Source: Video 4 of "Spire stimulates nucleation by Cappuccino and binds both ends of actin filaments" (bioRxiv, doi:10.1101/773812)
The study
The authors attach purified actin-assembly proteins to beads on a coverslip, add fluorescent actin and film single filaments by TIRF microscopy, to learn how Spire and the formin Cappuccino work together. There are no cells in this movie.

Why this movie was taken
It is a comparison for the Spire/Cappuccino beads. Cappuccino did not work when attached to beads, so another formin, mDia1, was attached instead. The 1 µm Flash Red streptavidin bead carrying biotinylated mDia1 is shown in green; actin (1 µM, 20% labelled with Oregon Green) is magenta, with 1 µM S. pombe profilin in solution. Single panel after an opening title card; the legend says a white arrow marks the tracked filament. Brighter or darker patches along a filament can serve as position marks, and actin already in a filament bleaches with time. The printed clock reads 08:00 at the end, probably min:s; the frame interval is not given. Scale bar 5 µm.

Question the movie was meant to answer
Does the tracked filament change in length, and if so, where along it, relative to the bead, is new actin added?

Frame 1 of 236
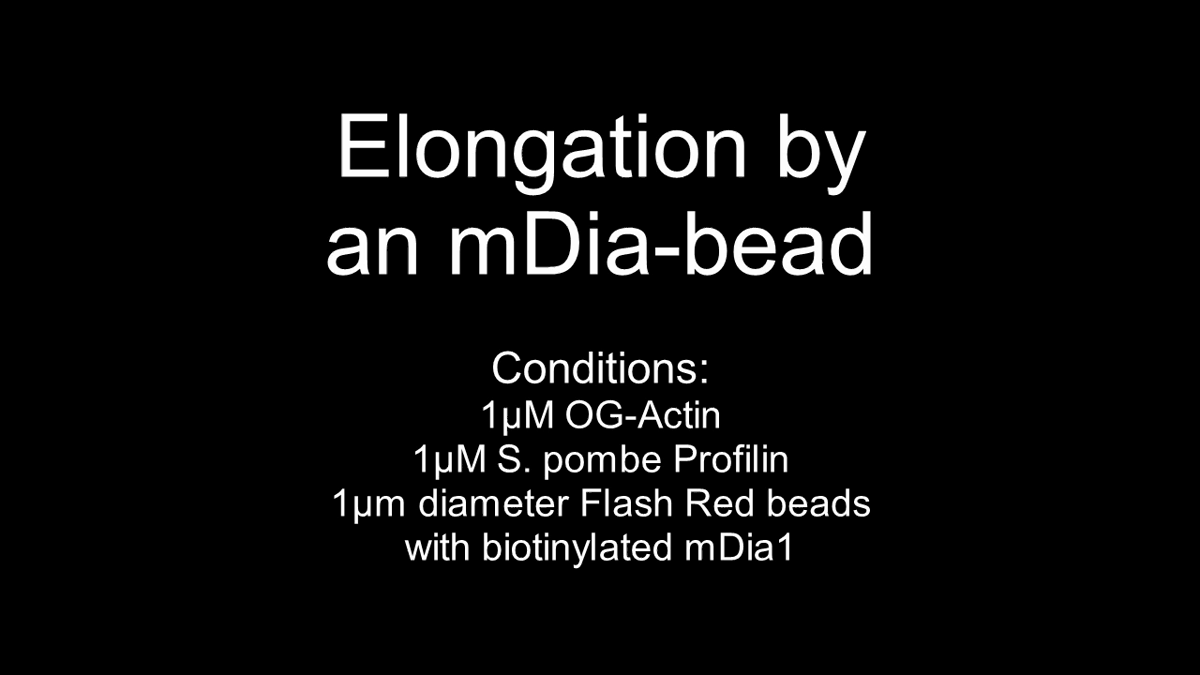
This is a reconstituted system of purified actin, profilin and the formin mDia1, with no cells. Actin filaments are polar: in other work, profilin-bound monomers add at the fast-growing barbed end and are blocked from the pointed end, and profilin also suppresses spontaneous nucleation. An mDia1 dimer normally encircles the barbed end with its FH2 domains and steps along as subunits join, while its FH1 domains capture profilin-actin and deliver it, so growth can outpace that of a free end.

Here biotin-streptavidin fixes mDia1 to a bead, which makes the site of growth readable. If the formin holds a growing barbed end, new actin must enter at the bead. Older segments and their fluorescent marks would then move away from it, or the filament would buckle if its far part were stuck. If the bead holds the pointed end or side instead, a free barbed end would grow outward and marks between the bead and that end would keep their distance from the bead. Newly added actin should also be less bleached.

The reaction's state can't be judged yet, because this opening card gives only the conditions, with actin and profilin both at 1 µM. Its word "elongation" is the authors' description; the filament itself has yet to show growth or its location.

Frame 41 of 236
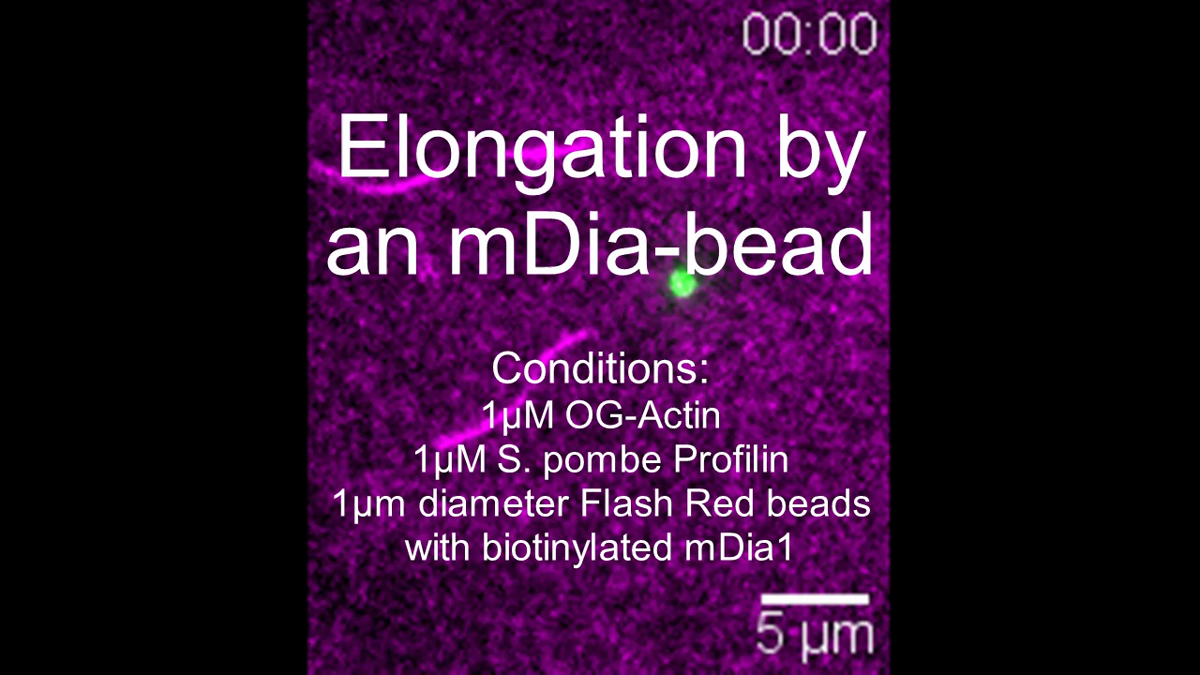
Actin has already polymerised before the printed clock starts. At 00:00 at least two filaments lie on the coverslip, the clearer one roughly 9 µm long, or about 3,000 subunits at the known 370 per µm. A free barbed end in 1 µM actin typically adds around 10 subunits per second, so that length implies some minutes of earlier growth, unless a formin sped it up or fragments joined.

Neither filament visibly reaches the mDia1 bead; the nearest tip stops about 5 µm short. These filaments probably nucleated in solution and could serve as bead-free comparisons, although a link to the bead isn't excluded. A filament held on a 1 µm bead may rise out of the thin TIRF layer, and the fading title hides part of the bead's surroundings. The grainy background probably includes unassembled labelled actin, the pool for further growth. One time point can't show elongation or which ends are barbed.

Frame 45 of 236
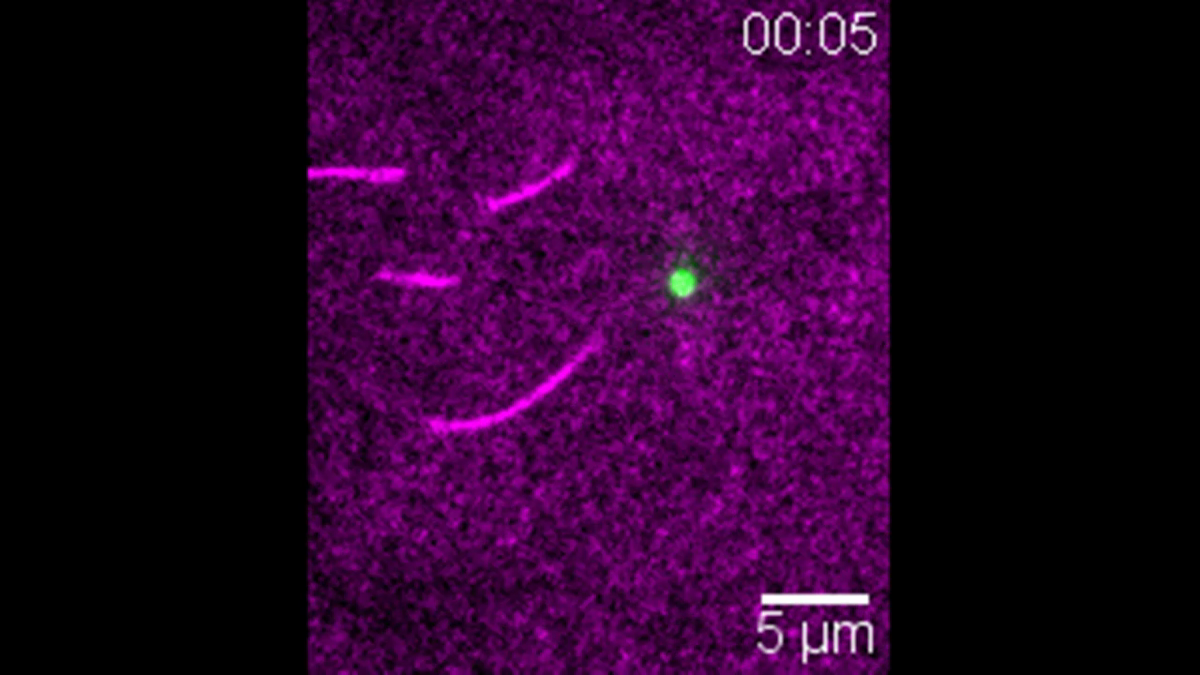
The filaments are bending and swinging freely, so over about 5 s thermal motion, perhaps with some flow, dominates over any growth. The lower filament relaxes from an S-shape into a single arc but stays near 9–10 µm long. In 5 s a free barbed end would typically add only about 0.1–0.2 µm here, too little to resolve.

A roughly 4 µm stretch now appears where there was only a faint patch. Polymerising that much would need nearly 300 subunits per second, so existing actin probably dropped into the thin TIRF layer. The visible pieces may therefore be parts of longer filaments, and their ends need not be real ends.

This corrects my earlier count and my view that filaments lie on the coverslip: three pieces were already visible at 00:00, and they are not firmly stuck. The lower filament fades as it nears the bead, which makes an unseen link through a raised segment more plausible, though still unproven.

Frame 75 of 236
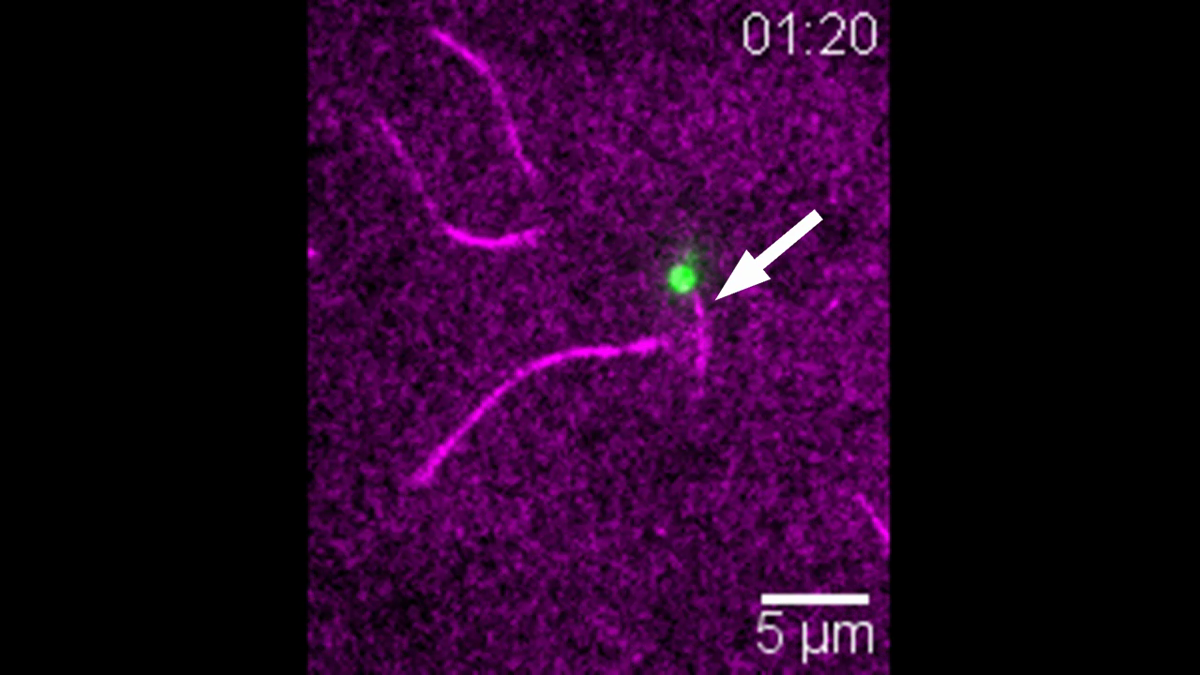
The mDia1 bead now appears to hold a filament, and the white arrow, shown from 00:45, marks it as the tracked one. By 00:55 about 2.5 µm of actin lies beside the bead, and by 01:20 this has swung to a new angle while its inner end stays next to the bead, as expected of a tethered filament pivoting. Its tip goes from about 3 µm away at 00:45 to about 5 µm at 01:20, or roughly 20 subunits per second. That exceeds the typical free-end rate in 1 µM actin and suits mDia1 feeding profilin-actin into a held barbed end, but actin entering the thin TIRF layer could inflate it: the micrometre nearest the bead is still dim. No clear fluorescent mark yet separates growth at the bead from growth at the outer tip.

The lower filament lengthens more convincingly, from about 9.5 to 14 µm over 75 s (near 20 subunits per second), so the pool supports elongation away from the bead too. Its near tip now points past the bead, weakening my suggested link, though whether it has formin at its end is unknown.

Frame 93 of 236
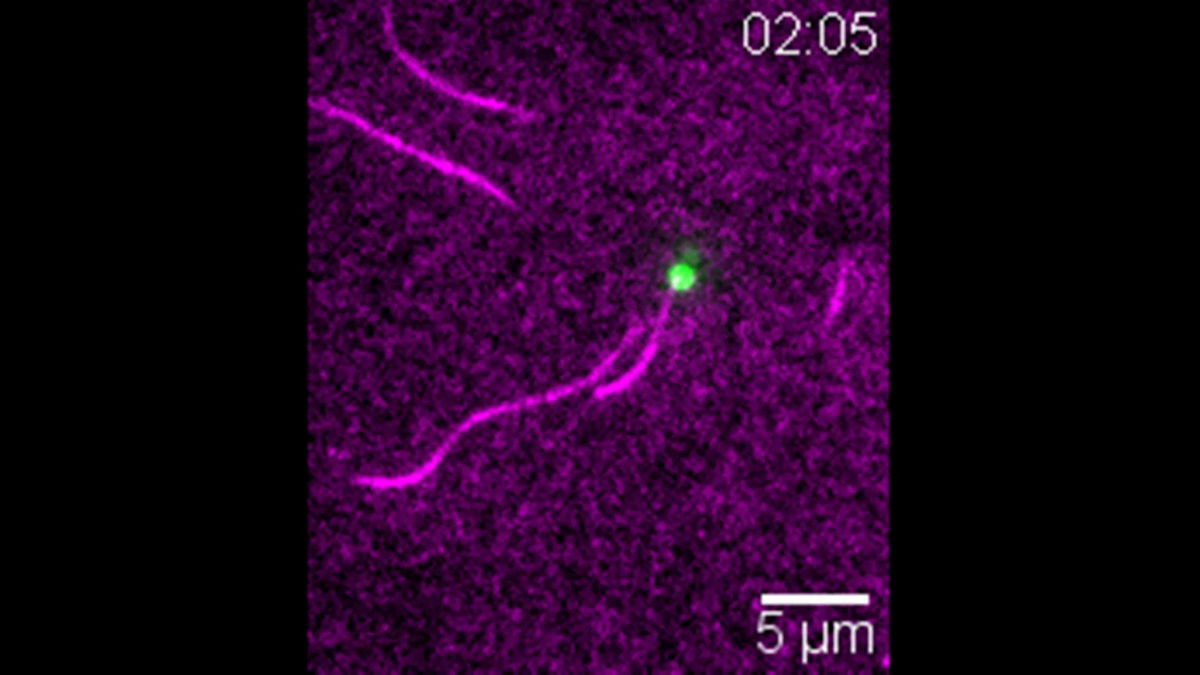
The mDia1 bead keeps its grip on the tracked filament, whose inner end stays at the bead while the outer part swings across to lie beside the lower filament, as a tethered polymer would. From 02:00 actin signal also overlaps the bead's edge, so the contact itself has come into view. The two filaments cross at about 01:50 and lie apart at 01:55, so they seem to be independent.

The tracked filament lengthens from about 5.5 to 6.5–7 µm in 45 s, roughly 10–13 subunits per second. My earlier 20 was probably inflated by actin dropping into the TIRF layer. The lower filament gains nearly 3 µm, about twice as fast, so nothing here shows faster growth by mDia1.

A possible mark now appears: the outer part of the tracked filament is bright and the 2–3 µm nearest the bead dimmer. New actin entering at the bead could look dim, because profilin-formin assembly is known to disfavour labelled subunits, but a segment rising toward the bead would dim too. If the bright part moves outward as the dim stretch lengthens, insertion at the bead is favoured.

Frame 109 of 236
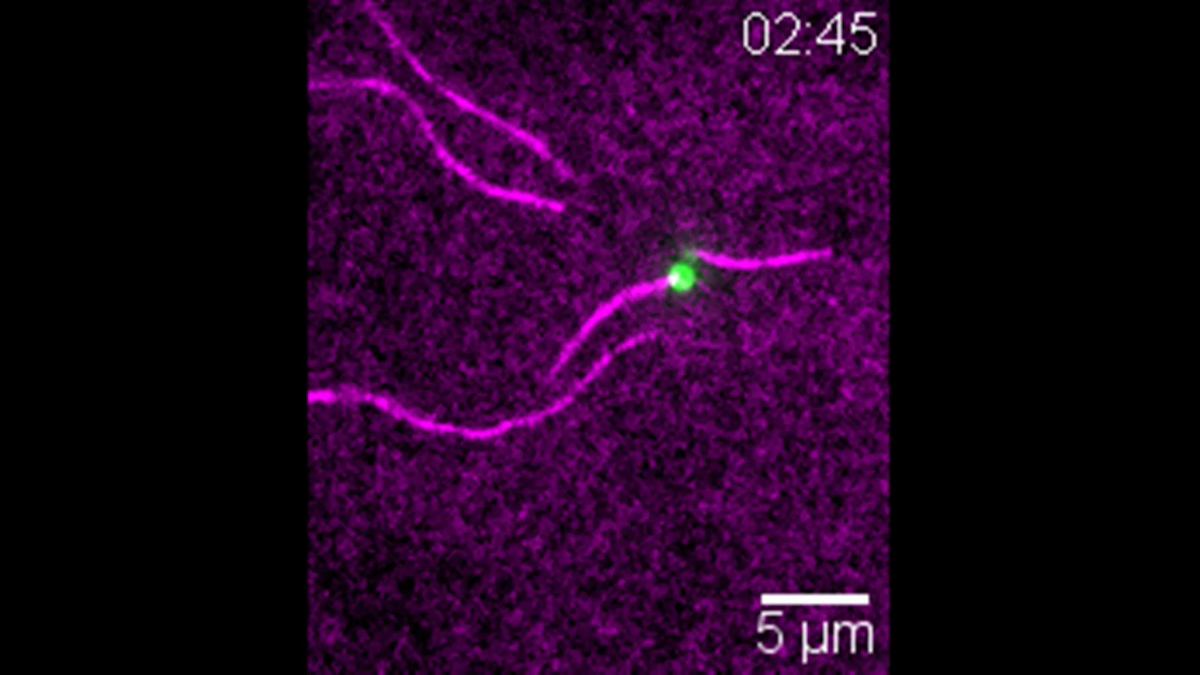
The mDia1 bead may now hold two filaments. Besides the tracked one, an actin piece that lay to the right swings in by 02:25, and from 02:30 its inner end stays at the faint spot on the bead's upper edge while its outer part pivots. About 6.5 µm is visible by 02:45. A similar piece lay there briefly at 01:40 and then drifted off, so this may be loose contact; a second, out-of-focus bead as its anchor is also possible.

The tracked filament keeps its attachment but lengthens only from about 7 to 7.5–8 µm, a change within the scatter caused by its tip fading in and out. The lower filament goes from about 17 to at least 18 µm before leaving the field, so mDia1 still shows no visible advantage.

The bright–dim mark I proposed fails: the tracked filament dims along its whole length by 02:15, then brightens up to the bead, so height probably explains it. Finer light and dark variations along it do seem to drift away from the bead, by about 0.03 µm per second. That would fit actin entering at the bead, but 40 s of it is only a first hint.

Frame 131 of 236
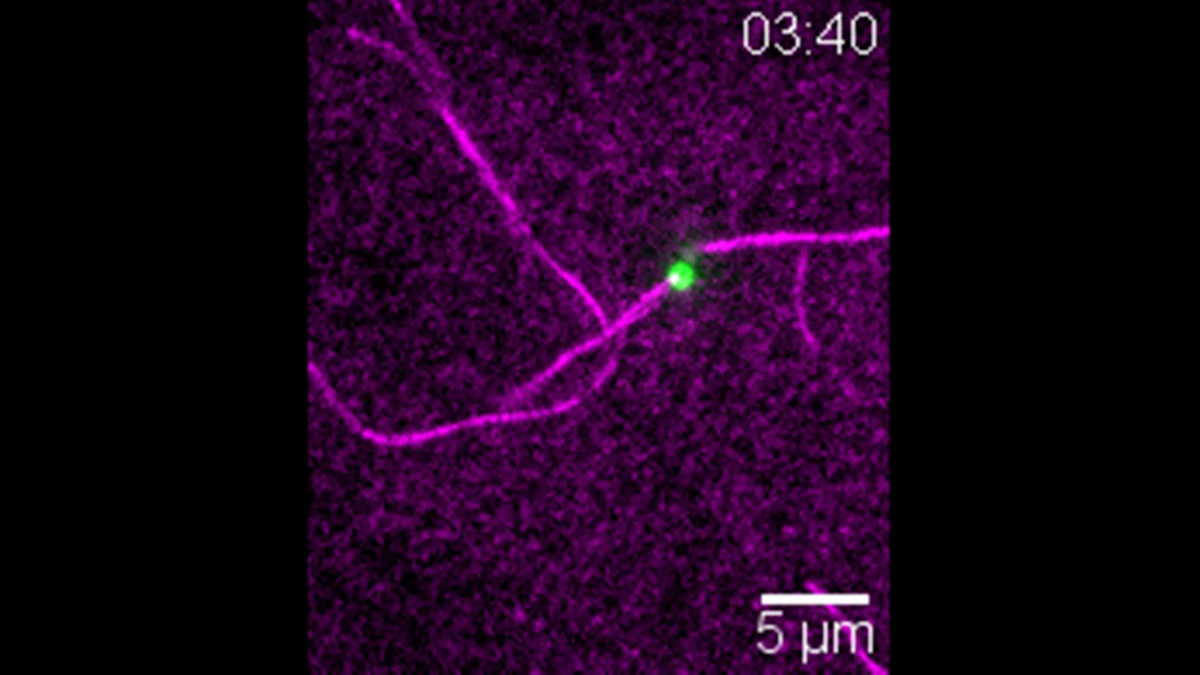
Both actin filaments beside the mDia1 bead keep elongating while pivoting about their inner ends. The tracked one goes from about 7.5 to 10 µm over 55 s, roughly 13–17 subunits per second. The one on the opposite side goes from about 6.5 to nearly 9 µm in 35 s (near 25 per second), then leaves the field. This removes my doubt about whether the tracked one was still growing.

Bead-free actin seems to lengthen as well: a piece of about 2.3 µm that appears by 03:00 drifts and rotates, reaching nearly 5 µm by 03:40, though settling into the TIRF layer may contribute. A clear mDia1 advantage therefore remains unproven.

The lower filament's end comes to lie alongside the tracked one near the bead by 03:30, so it could be mistaken for a third attachment. The light and dark variations along the tracked filament now move away from the bead at about 0.035–0.04 µm per second, close to its rate of lengthening. The older actin is therefore being carried outward, as expected if mDia1 adds subunits at the bead. Growth at the outer tip would have left these marks at a fixed distance. The marks are faint, so this rests on the whole pattern rather than one spot.

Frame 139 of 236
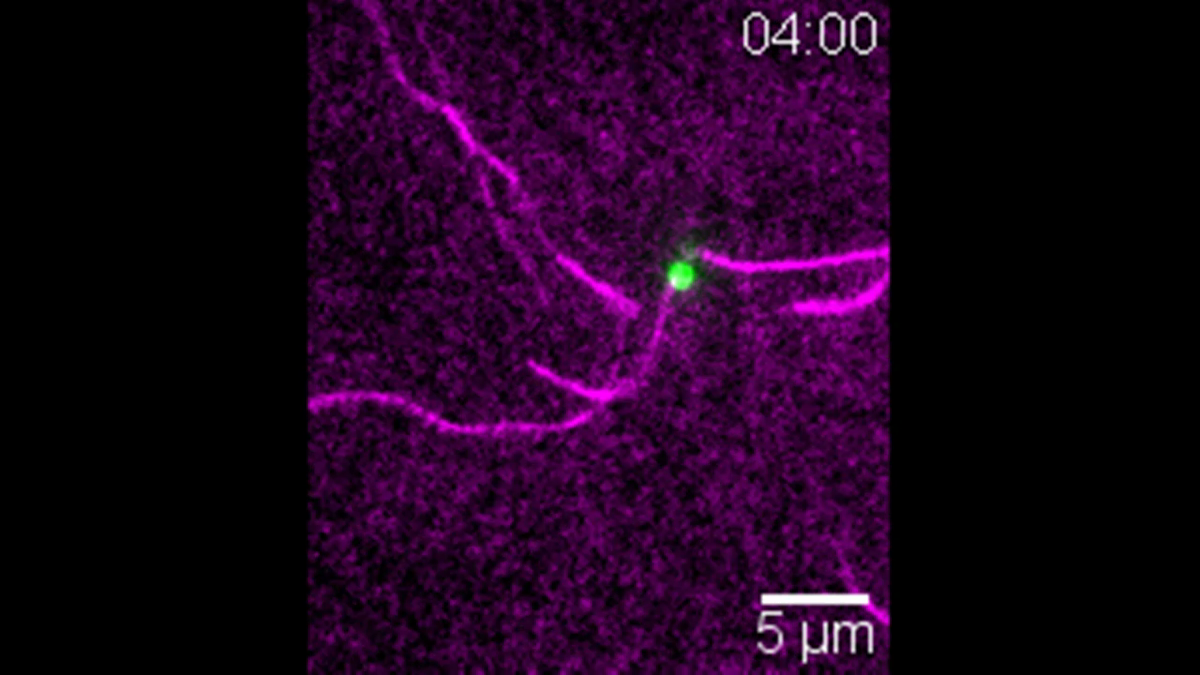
The two actin filaments beside the mDia1 bead keep their positions while thermal motion, perhaps with some flow, bends them. The filament on the opposite side bows one way by 03:45 and the other by 03:55, still pivoting at the same point. The first is straight at 03:50 but hooked by 03:55. Actin's known flexibility (persistence length about 10 µm) allows such a bend. Growth at the bead against a stuck outer part could also buckle it, but its outer tip moves freely, so the hook isn't evidence of insertion there.

Measured along its curve, the first filament is about 10.5 µm, up from about 10. That fits the earlier rate, but 20 s is too short to be sure. Its inner few micrometres dim within seconds as it bends, again pointing to height rather than newly added actin.

The lower filament's end now appears to cross the first one well short of the bead, strengthening the view that it is not held there. Bending and crossing hide the outward drift of marks over so short a time, so this interval neither strengthens nor weakens the case for insertion at the bead.

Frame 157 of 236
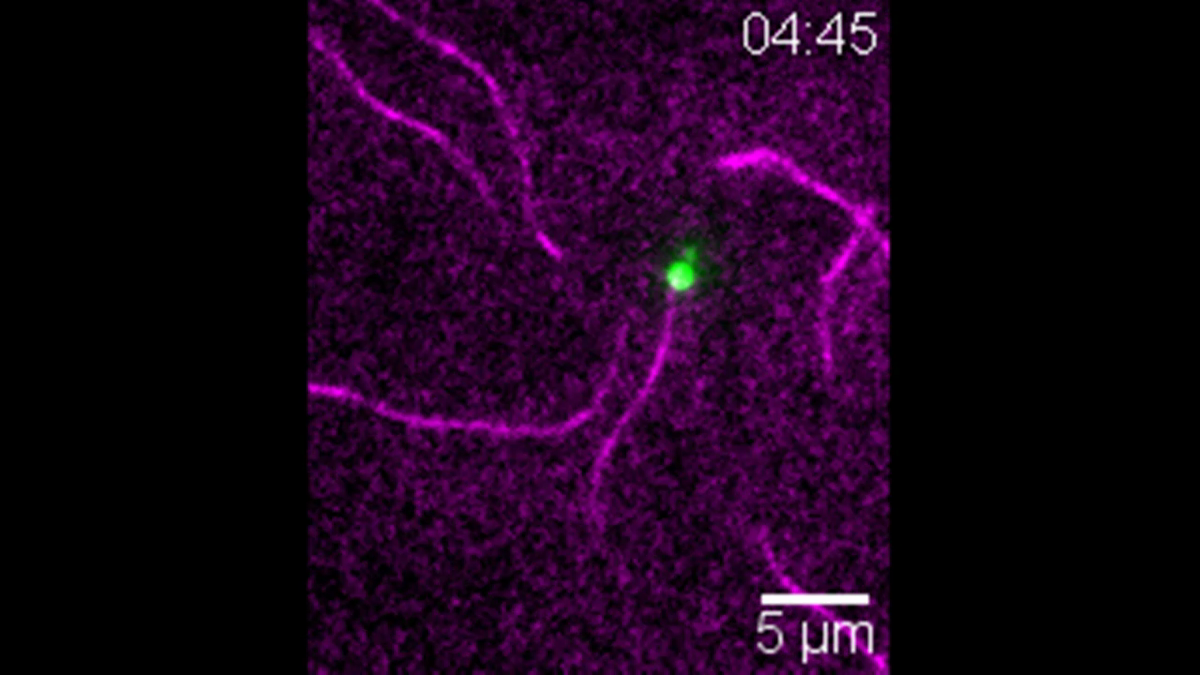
The filament on the opposite side is no longer held at the mDia1 bead. Its inner end is still within about 2 µm of the bead at 04:20, but lies roughly 4 µm away by 04:30 and 5–6 µm by 04:45. It could have slipped from the formin or broken near the bead. It may also never have been bound, since mDia1 is known for long, processive association that profilin prolongs (PMC5969902), and this end was always nearer the faint spot than the bead itself. My earlier claim of two held filaments is therefore doubtful.

The first filament keeps its inner end at the bead while it straightens and curves again, so it is the stronger case for attachment. It grows from about 10.5 to 12–13 µm in 45 s, some 12–17 subunits per second, still no clear formin advantage. It merges with the lower filament around 04:15–04:20, then separates, and the latter ends some 3–4 µm short of the bead.

Light and dark variations along the first filament continue to move outward at about 0.03 µm per second, near its rate of lengthening. That again favours subunits entering at the bead, although the crossing filament disturbs part of the pattern.

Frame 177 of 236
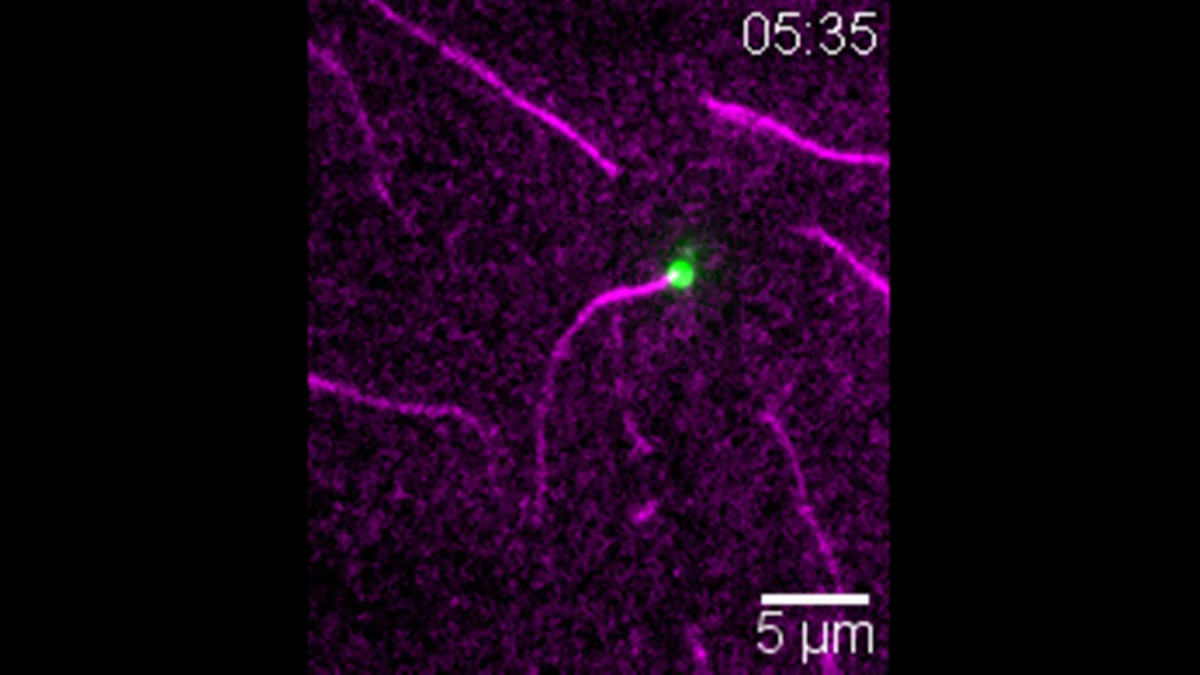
The mDia1 bead still holds the first filament, which pivots at its inner end from pointing downward to leaving the bead sideways, then curving down. It also keeps growing, from nearly 13 to 14.5 µm along its curve in 50 s, or roughly 15 subunits per second. That is near its earlier pace, so any mDia1 advantage over free ends remains unproven.

The filament's inner 4–5 µm is dim until 05:00, brightens by 05:10 and is the brightest part by 05:25. Fresh, unbleached actin entering at the bead should look like this in time, but making so long a stretch that fast would need well over 100 subunits per second. Settling into the TIRF layer therefore explains the sudden change, and it masks the drift of marks here.

The lower filament probably breaks. It is continuous where it crosses the first one until 05:25, but by 05:30–05:35 its remaining part ends beyond the crossing and then about 2 µm short of it. A separate faint piece of about 7 µm lies on the bead side, with its near end roughly where the lower filament's end had been. The filament that left the bead has not rebound.

